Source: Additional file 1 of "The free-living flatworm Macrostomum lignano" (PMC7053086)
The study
The authors introduce Macrostomum lignano, a small, transparent marine flatworm from beach sand, as a laboratory animal, covering its anatomy, life cycle, culture, research questions and methods.

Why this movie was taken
It illustrates the living adult and is cited where the review describes the body wall and body movements. Adult worms are filmed in the presence of diatom algae, the food used in laboratory culture (the review names Nitzschia curvilineata for culture; the species in this movie is not stated). No treatment or transgenic line is mentioned. It is a single-panel light-microscope view with no fluorescent marker; colours are those of the specimen and lighting. The small yellow-brown oval bodies around the worm are presumably the diatoms. Adults are 1-2 mm long and 0.3 mm wide, with a ciliated epidermis, circular, diagonal and longitudinal muscle fibres, a mouth, a pharynx and a blind-ending rod-shaped gut. The first and last frames appear to differ in magnification. No scale bar, clock or frame interval is given; many frames are duplicates.

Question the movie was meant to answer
How do living adult worms move and behave when diatom algae are around them?

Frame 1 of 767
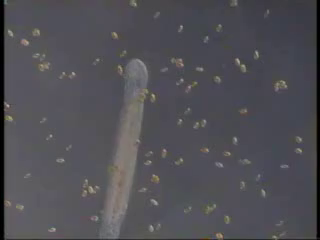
An adult *Macrostomum lignano* lies stretched out among scattered algal cells, presumably the diatoms it eats, and its behaviour depends on two motors. In flatworms of this kind, beating cilia on the epidermis glide the animal smoothly over a surface. The body-wall muscles shape and steer it: circular fibres lengthen and thin the body, longitudinal fibres shorten or bend it, and diagonal fibres help it twist. With no rigid skeleton, these muscles work against the body's own tissues and fluid. From other work, the front end carries the brain, eyes and sensory cells, the mouth and pharynx lie just behind on the underside, and adhesive glands in the tail can anchor the worm.

The movie asks how these parts are used when food is nearby. Here the body is long, nearly straight and evenly wide, so no strong bend or contraction is under way; one frame cannot show whether the worm is gliding. The rounded, clear end is probably the head, because the denser, food-tinted gut begins behind it and runs down the midline. The tinted gut suggests the worm has already eaten. A few algae overlap the body, but whether they touch it, or are being eaten, cannot be told. The tail lies out of view.

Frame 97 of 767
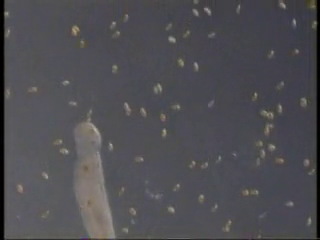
The worm is gliding forward and turning with its head, then slows to a near stop at a small group of algae. It advances steadily past the algae with its trunk outline smooth, as ciliary gliding would produce, though no cilia are resolved; this confirms that the clear end leads. The pale tail comes into view and slides forward too, so its adhesive glands are not holding it. The initial stillness may only be repeated frames, and the operator's re-centring is discounted here.

Partway along, the front of the body curves sharply toward one or two algal cells, probably because longitudinal muscle shortens on the inner side. The worm then straightens and glides on, and at least one of these cells remains beside its flank, so contact did not mean capture.

At the next group the head broadens and a shallow waist appears behind it, suggesting local muscle contraction, perhaps while probing or feeding. Some of the cells now lie under or inside the head; the view cannot separate these, so swallowing is unproven. The dark spot at the front of the trunk is an alga the head has just glided over, because it keeps its place among the free algae; the others could be gut contents.

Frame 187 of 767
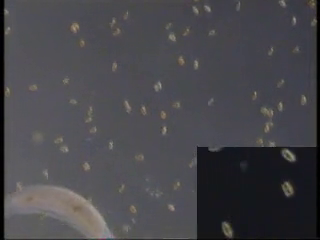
The worm probes the algal group, most likely swallows one cell, then turns away. After pushing slightly farther in, the head draws back and a waist tightens behind it. As this happens, an alga that showed through the head travels rearward through the neck and enters the trunk beside an older spot. Pharyngeal muscle probably drew it in, although the mouth is not resolved. The place it held in the group is bare once the worm has left.

Feeding is incomplete: its neighbours at the front edge remain. The older front-trunk spot stays behind as an intact free alga when the trunk moves off, so it was only overlapped. Two spots do travel with the curved trunk, as gut contents would, and one of them is probably the swallowed cell.

Before turning, the head blurs, suggesting that it lifts off the bottom. It then swings sharply aside, probably by one-sided longitudinal contraction, and the trunk follows in a smooth arc as the head leaves view. Cilia probably supply the forward drive again. The inset, a separate magnified view, shows oval, shell-like cells consistent with diatoms.

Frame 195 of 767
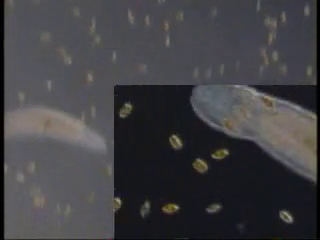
The worm keeps gliding away from the algal group, and its trailing end comes back into view: a pale, blunt tail. Measured against the algae, which shift together because the view is being moved, the tail and a dark gut spot both travel toward the departed head. This supports the earlier reading that the trunk follows the head's arc. The tail slides freely, so its adhesive glands, known from other work, are probably not anchoring it. Ciliary thrust while the body muscles hold the curve would explain this steady motion.

The magnified view now shows a worm's front end, which may be from a separate recording. Its clear, rounded head lacks gut, and a shallow neck marks where the tinted gut region begins. Yellow-brown bodies lie within the outline around that neck, where the mouth and pharynx should be, and one still has a diatom-like oval shape. They could be swallowed algae or free cells lying above or beneath the worm; a still posture cannot separate these. No swallowing is seen here, and nearby algae stay untouched.

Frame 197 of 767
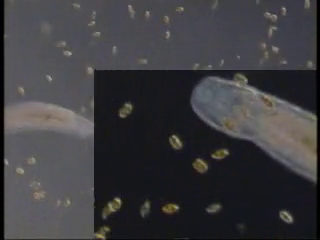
Neither worm visibly changes its behaviour over these two frames. In the wider view, the curved trunk and its gut spot shift almost exactly with the surrounding algae, so this is mostly view movement, and any gliding is too small to measure. The trunk keeps its bend, consistent with continued one-sided muscle tone. The tail has not contracted: the enlarging magnified view is covering it.

That view uncovers more of the second worm rather than showing it enter. The head is a broad, clear lobe with no gut, and one alga lies against or across the flank near the neck. The algae-like bodies within the outline keep their places, so there is no sign of swallowing or of pharyngeal or gut muscle moving food. The free algae are equally still, so this picture may be held on one frame, and its stillness cannot be read as the worm resting.

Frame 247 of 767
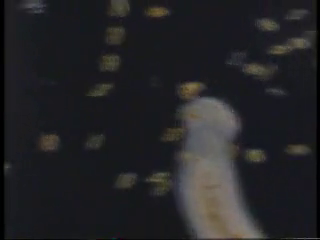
The worm steers with its front end, then glides past the algae without clearly eating any. While the trunk barely moves, the head swings aside until the neck is sharply bent, probably because longitudinal fibres shorten on the inner flank. The front then straightens and lengthens along the new heading, probably as circular fibres squeeze it thinner while epidermal cilia drive it on, and the trunk follows.

This movement shows that the larger oval bodies around the neck were not swallowed. They stay fixed relative to the free algae while the worm moves: one comes out beside the flank as an intact oval, and another ends up over or under the gut region. The algae's stillness also no longer suggests a held picture.

At the end the head appears shorter and rounder, with a waist behind it, and an alga lies at its front edge. This resembles the earlier probing posture, but motion blur hides any contact or mouth opening.

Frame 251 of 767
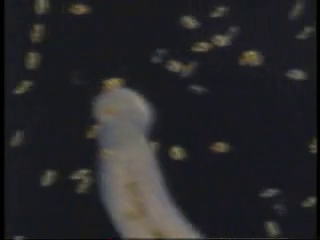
The worm is probing slowly with its head: it advances slightly onto the alga at its front edge and shifts toward one side, while the trunk barely moves. The large apparent movement belongs to the view, because the free algae shift together. Measured against them, the head gains only about a tenth of its width. Its neck partly covers an alga on one flank and exposes more of one on the other. Small, local contractions of the body-wall muscles probably aim the head here, since ciliary gliding alone should carry the trunk along too.

The rounded head and waist persist as the picture sharpens, so this posture is not a product of blur. The alga in front keeps its place among its neighbours, partly overlapped by the head, so it has been neither visibly pushed nor swallowed. The mouth, known to lie underneath, is not resolved. A small tinted spot in the head keeps roughly its distance from the free algae, so it is probably an alga the head has covered, not ingested material.

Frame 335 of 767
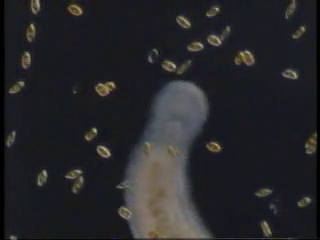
The worm very probably eats an alga here, and its passage inward can be followed. The tinted spot in its head was a free alga at first: it keeps its place among its neighbours as the head glides over it. Once the neck region lies above it, the neck narrows to a tight waist and the spot travels rearward through the neck into the front of the gut, where it joins the dark contents and stays with them as the body moves. When the head leaves, bare ground is exposed where that alga lay. The pharynx on the underside probably drew it in whole; sticking to the epidermis is less likely, because the spot ends up on the gut midline.

The worm is selective or simply misses much: the paired algae it covered remain behind.

It then draws back by about a head's length, rounding its head, probably through longitudinal shortening and local circular squeezing. It bends briefly over another alga, withdraws again, and finally stretches along a new heading. The softer head outline suggests it is raised, perhaps searching. Algae overlapping the neck stay in place, so they are not gut contents.

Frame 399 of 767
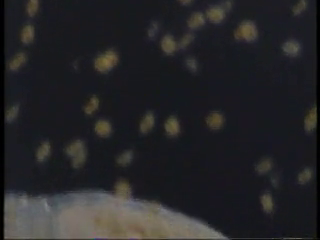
The worm ends its forward search with a sharp sideways turn, and no feeding is seen. It first stretches its head straight onto an alga, visible through the clear tissue. The head then folds to about a right angle, creasing the inner flank while the trunk shifts only slightly. This fits strong one-sided longitudinal shortening with the outer flank stretched. The bend then opens and the trunk is carried along the new heading, probably by cilia, until the head leaves view.

The probed alga remains, slightly rotated, so the head nudged it without eating it. The two cells overlapping the neck emerge intact, confirming that they were not gut contents, and the pair the head crosses also reappears. Darker gut spots travel with the trunk. A pale streak at the bent neck may mark the pharynx or folded tissue.

The trunk was soft too earlier, and refocusing sharpens the worm as the algae blur, so head-raising is less certain than I suggested; the body may simply lie above the algae.

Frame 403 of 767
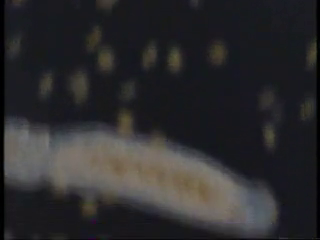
The worm is nearly stationary, holding a gentle trunk bend after its turn, and no feeding is visible. Nearly all the apparent displacement belongs to the moving view, because the body and the free algae shift together. The trunk flank does slip slightly off one alga, exposing more of it, but that is too little to establish directed gliding. Sustained body-wall muscle tone, slightly greater on the inner side, probably holds the curve.

The view now uncovers the opposite end: the tinted gut stops short of a pale, rounded lobe behind a slight narrowing. This is probably the tail, which carries adhesive glands, since the wider clear region beyond the gut's other end fits the neck and head; blur leaves that assignment uncertain. The row of dark spots lies along the midline, as contents of a blind rod-shaped gut would. Algae overlapping both flanks keep their places, so the worm is neither swallowing nor dragging them. Whether the tail is anchored cannot be told from this brief stillness.

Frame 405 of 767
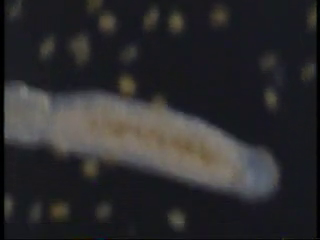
The worm is holding almost still, with no measurable gliding, bending or feeding. Its trunk, gut spots and pale end lobe all shift by nearly the same amount as the free algae, so the displacement comes from the view. The gentle bend and the narrowing in front of the end lobe are unchanged, which suggests that steady body-wall muscle tone is holding the posture. Cilia may still be beating without net travel, but they are not resolved.

As the motion blur eases, the algae at the flanks regain compact outlines beside the body. The one the flank slipped off stays clear of it, as expected if that small slip was real. The midline gut contents keep their spacing, so no gut movement is detectable. The sharper end lobe remains rounded and free of gut, compatible with a tail, but no adhesive contact is visible and this brief pause cannot show whether it is anchored.

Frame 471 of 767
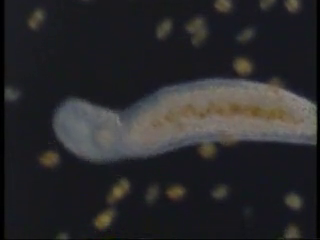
The worm probably swallows something here, then glides forward again while its head searches from side to side. The clear lobe confirms the head, so the opposite end seen earlier was the tail. A tinted body shows in the neck beside a pale patch, darkens there, then passes rearward through a tightening waist into the front of the gut and joins the dark contents. It covers about half a head's width against the algae while the trunk moves the other way, so this is not an overlapped free cell. Pharyngeal muscle probably drives the passage. Where the body came from is unseen: it may be an alga taken earlier or gut material brought forward and swallowed again.

Meanwhile the gut contents travel forward but the head tip barely advances, so the front rounds up, probably through longitudinal shortening as cilia drive the trunk on. The head then bends to one side, reaching the edge of a paired alga, before swinging back and pushing forward. The body is left in an S-curve with a creased neck, as longitudinal fibres on opposite flanks contracting in turn would produce. The pair remains afterward.

The rear end of the gut contents also moves forward, so the tail is probably not anchored. The pale patch moves with the worm and lies where the tinted body lodged, so it may be the pharynx.

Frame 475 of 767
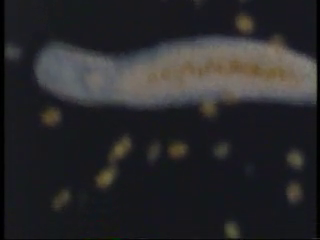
The worm straightens its neck and extends its head along the new heading, partly unwinding the S-curve. Measured against the algae, the head tip advances by about a third of the head's width or slightly more, while the gut contents hardly move forward. The front is therefore lengthening far more than the animal is gliding, probably because longitudinal fibres on the creased flank relax while circular fibres squeeze the front longer and thinner. The crease opens as the neck shifts toward that flank, with most of the change coming early, although repeated frames make speed unreliable.

The pale neck patch persists after the crease opens and moves with the stretching tissue. This makes a simple fold unlikely and favours an internal structure, possibly the pharynx. The head nears an alga without eating it, and the algae along the trunk stay in place, so this looks like renewed travel or searching, not feeding.

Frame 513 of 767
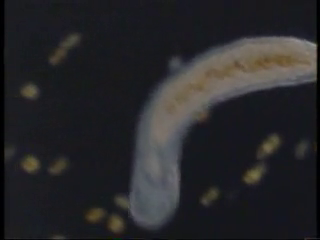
The worm turns through about a right angle by testing a bend with its head, then feeding its trunk through that bend. The head first stretches straight ahead, swings aside, partly straightens as it advances, and then bends more strongly the same way. After that, the bend stays roughly in place relative to the free algae while it passes from the neck into the front of the trunk. The gut contents move along behind, so ciliary gliding probably supplies the drive while one-sided longitudinal contraction passes tailward.

The head ends beside three algae, covering the edge of one. They keep their places, so no feeding is shown. By contrast, a pale particle beside the head is displaced and stays against the outer flank as the trunk curves, perhaps through pushing, mucus or ciliary currents.

The pale neck patch lengthens into a streak in line with the gut as the neck stretches, further favouring the pharynx. A narrowing briefly visible behind the gut probably marks the start of the tail.

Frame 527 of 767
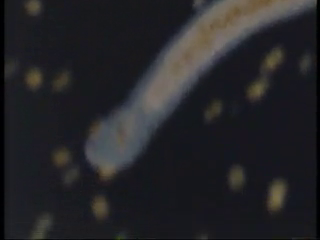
The worm reverses part of its turn and glides its head over the nearby algae, but no feeding is shown. The head first swings toward the opposite flank, making a shallow S-bend, then stretches along the new heading as the trunk bend opens out. Longitudinal fibres on the two flanks probably exchange activity: the formerly shortened side relaxes while the other contracts near the neck.

The front of the gut then advances faster than the head, which rounds up above a waist, repeating the earlier pause-and-probe posture. Ciliary drive on the trunk and shortening of the front could both contribute. The spot now inside the head is one of the three algae, still in place among its neighbours; a second shows at the flank, and a new alga lies at the front edge.

The pale particle briefly separates as the trunk moves away, then drifts after it. Pushing cannot explain this return, so ciliary currents or a mucus tether become more likely.

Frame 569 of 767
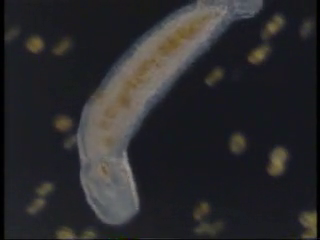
The worm crosses the algal group, steering away with its head, and no swallowing is visible. The alga at its front edge and the next one ahead pass beneath or above the head rather than being pushed aside. The front-trunk spots match their original places among the fixed neighbours, and the flank alga also still shows through, so these are probably overlapped algae, although real gut contents make the trunk spots harder to judge. The second of the two algae ahead now shows in the neck, close to its original place but beside the pale streak; it could be overlapped or already at the pharynx.

The head stays rounded while the trunk closes up behind it, then kinks sideways and lengthens along the new heading. One-sided longitudinal contraction probably sets the bend, and circular squeezing with ciliary drive carries the front onward.

The trunk sweeps briefly over algae on its inner side and leaves them in place, so it does not drag them. The rear gut and the pale tail lobe, set off by a constriction and angled to the trunk, come into view late. The rear gut's forward shift argues against firm tail anchorage.

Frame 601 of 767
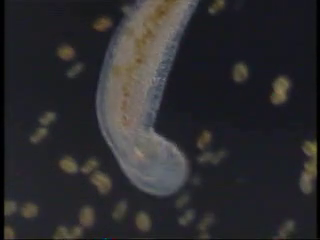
The worm glides on with its whole body and probably swallows an alga, then stops its trunk and steers with its head. The dark spot in the neck first travels forward with the worm, so it is no longer an alga lying on the ground. It then crosses the waist behind the head and enters the front of the gut, while the pale streak just ahead of it becomes clear again, as if the pharynx had emptied. Two front-trunk spots keep their places as tissue slides past and remain visible throughout, and a third emerges as an intact alga at the outer flank; these were overlapped, and their persistence makes refocusing a poor explanation for the neck spot's passage.

The head first shortens and bends aside, then straightens and stretches. Head and gut front then advance together by roughly a head's width relative to the algae, which suggests ciliary drive. The tail constriction also moves forward, so the tail is not firmly anchored. Finally the gut front nearly stops while the head swings sharply and the neck creases, probably by longitudinal contraction on the inner flank.

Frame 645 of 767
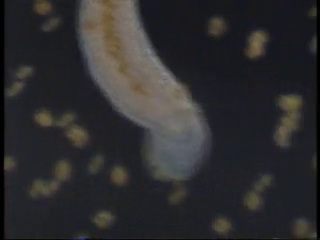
The worm searches to one side, then reverses its head while its trunk keeps gliding, and no new feeding is visible. The head first advances beside an alga, folds back toward that flank and covers it, shortening and sharply creasing the neck. It then stretches along the new heading, and finally swings to the opposite flank. Longitudinal fibres on the two sides probably contract in turn, with circular squeezing helping the stretch between bends.

Measured against the algae, the gut front travels forward by nearly a head's width, mostly as the bend opens, so ciliary drive probably continues while the neck muscles redirect the head. As the trunk shifts, it uncovers bare ground where the alga that passed through the neck had lain, which supports its having been swallowed. The alga covered here, by contrast, shows through the neck in its original place and re-emerges at the flank. Those now at the head's edge match free algae seen before, so these are overlaps.

The pale streak follows the neck through early bending, still favouring the pharynx. The head blurs during extension while the trunk stays sharper, from lifting or fast motion.

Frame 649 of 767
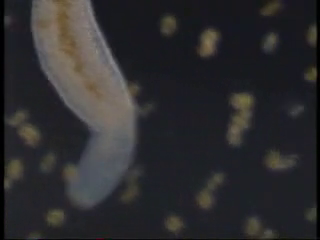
The worm carries its reversal through, swinging its head further toward the newly shortened flank and then stretching it out along that heading. Measured against the free algae, the head tip advances by most of a head's width while the front of the gut hardly moves, so the head and neck are reshaping rather than the whole animal gliding. The compact head becomes longer and narrower, as expected if circular fibres squeeze it and its longitudinal fibres relax, while one-sided longitudinal tone holds the neck bend.

The outer flank draws inward during the swing and uncovers two algae beside the neck; another comes clear of the head. All are in their former places, so they were overlapped, neither eaten nor dragged. The head now touches or overlaps one more alga, which also stays put. A faint tint at the head margin cannot be matched to a fixed alga, so I was too confident that every edge spot was one. The pale neck streak is no longer distinct, leaving the pharynx unresolved.

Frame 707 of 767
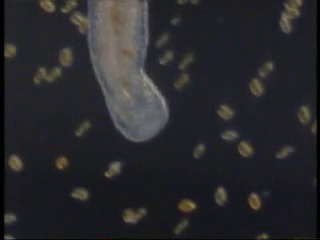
The worm probably takes in another alga here, then pulls back and turns its head. The trunk first catches up with the head, which rounds up above a waist as ciliary drive combines with longitudinal shortening. An alga that lay free ahead of the head now shows through it, and it keeps its place among its neighbours while the head pushes forward by about half its width. With the neck region over it, the worm draws back slightly and the spot shifts toward the gut, then follows the neck as it bends. Its old site, now at the body's edge, looks empty. Uptake by the pharynx fits best, though sticking to the underside is possible.

A second spot farther back shifts too, less decisively. Algae beside and just ahead of the head remain uneaten.

Finally the head swings opposite to its earlier bend, probably by longitudinal contraction on the other flank. The pale streak is distinct again near the spot, so its earlier disappearance may have been a focus effect.

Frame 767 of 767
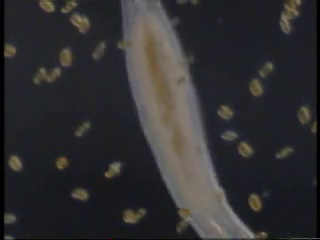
The worm appears to complete the swallow, alternates sideways searching with forward travel, then glides away with its whole body. As the head first bends, the spot at the neck crosses into the front of the gut and merges with its contents. The ground where that alga lay is now uncovered and stays bare. The other spot, in the front trunk, had a different fate: it comes out at the flank as an intact alga, about one cell length from where it first lay, so the body dragged it without eating it.

The head folds over two algae, reverses to curl the other way and straightens, uncovering both intact, before covering them again. Longitudinal fibres on opposite flanks probably contract in turn. The front then lengthens and the trunk follows quickly, advancing about two body widths between the last two views. Such travel with a smooth outline fits ciliary gliding, while the body-wall muscles hold a gentle curve. Both covered algae show through the passing trunk in their original places.

The last view shows most of the gut as a midline rod ending before a narrow, pale tail base. The tail has been carried forward, so its adhesive glands are not holding it firmly.

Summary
The worm combines two motors. Epidermal cilia, not resolved here, probably drive smooth gliding, as known for this species in culture dishes (PMC4016567), while body-wall muscles reshape and aim the body. No clock or frame interval is given, so frame numbers serve as times. A straight worm (frame 1) glides to an algal group, probes it, very probably swallows one cell and turns away (frames 1-187). A magnified view, possibly of another worm, takes over around frames 187-197. Its worm steers by bending the neck (247), covers algae with its head, and draws one through the neck into the gut (251-335). It turns sharply (335-399), then almost holds still with a gentle bend (403-405). Renewed searching alternates left and right bends, head rounding and stretching with whole-body travel (405-707), with further probable swallows at 405-471, 569-601 and 693-715. One-sided longitudinal contraction probably makes the bends, and circular squeezing the lengthening. Finally the trunk glides on quickly (747-767). The tail moves forward whenever travel can be measured, so it is not firmly anchored then. Most algae that seemed to be inside the worm were only overlapped.

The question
The movie largely answers this. Adults glide with a smooth outline, steer with the head, pause, and alternate sideways searching with forward travel (frames 1-97, 471-527, 601-645 and 707-767). They pass over many algae without moving or eating them. They also feed: five times a tinted body passes from the head or neck into the gut front (97-187, 251-335, 405-471, 569-601 and 693-715). In four of these an alga is seen free beforehand and its place is bare afterward; at 405-471 the origin of the body is unseen. Sticking to the epidermis cannot be fully excluded, but each spot ends among the gut contents. The mouth and cilia are unresolved, and without an algae-free comparison the movie cannot show that algae cause the searching.

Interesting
1. The head sets a path that the trunk follows. At 475-513 the bend stays nearly fixed relative to the algae while the body passes through it. This could mean that contraction travels tailward at gliding speed. I am fairly sure of the pattern, not the mechanism. Timed tracking of body curvature, with muscle calcium imaging or muscle blockers, would test it.

2. Swallowing goes with a rounded head and a tight waist, where the pharynx should meet the gut. The waist could help squeeze a cell onward, or just come with shortening, since similar waists form without feeding. I am fairly sure of the pairing, not the cause. Side views with labelled pharynx and body-wall muscle would test it.

3. The worm leaves most algae it covers, and one was dragged about its own length but not eaten (649-767). It could be choosing by taste or touch, be partly fed, or fail to bring its mouth over them. Non-feeding is clear for many cells; the reason is a guess. Filming from below, with starved and fed worms offered algae and inert beads, would separate these.

4. A pale particle follows the worm after the trunk moves away (513-527), while the algae stay put. A mucus tether or ciliary current could explain it. My confidence is low, from one particle. Tracer beads and mucus staining would distinguish them.

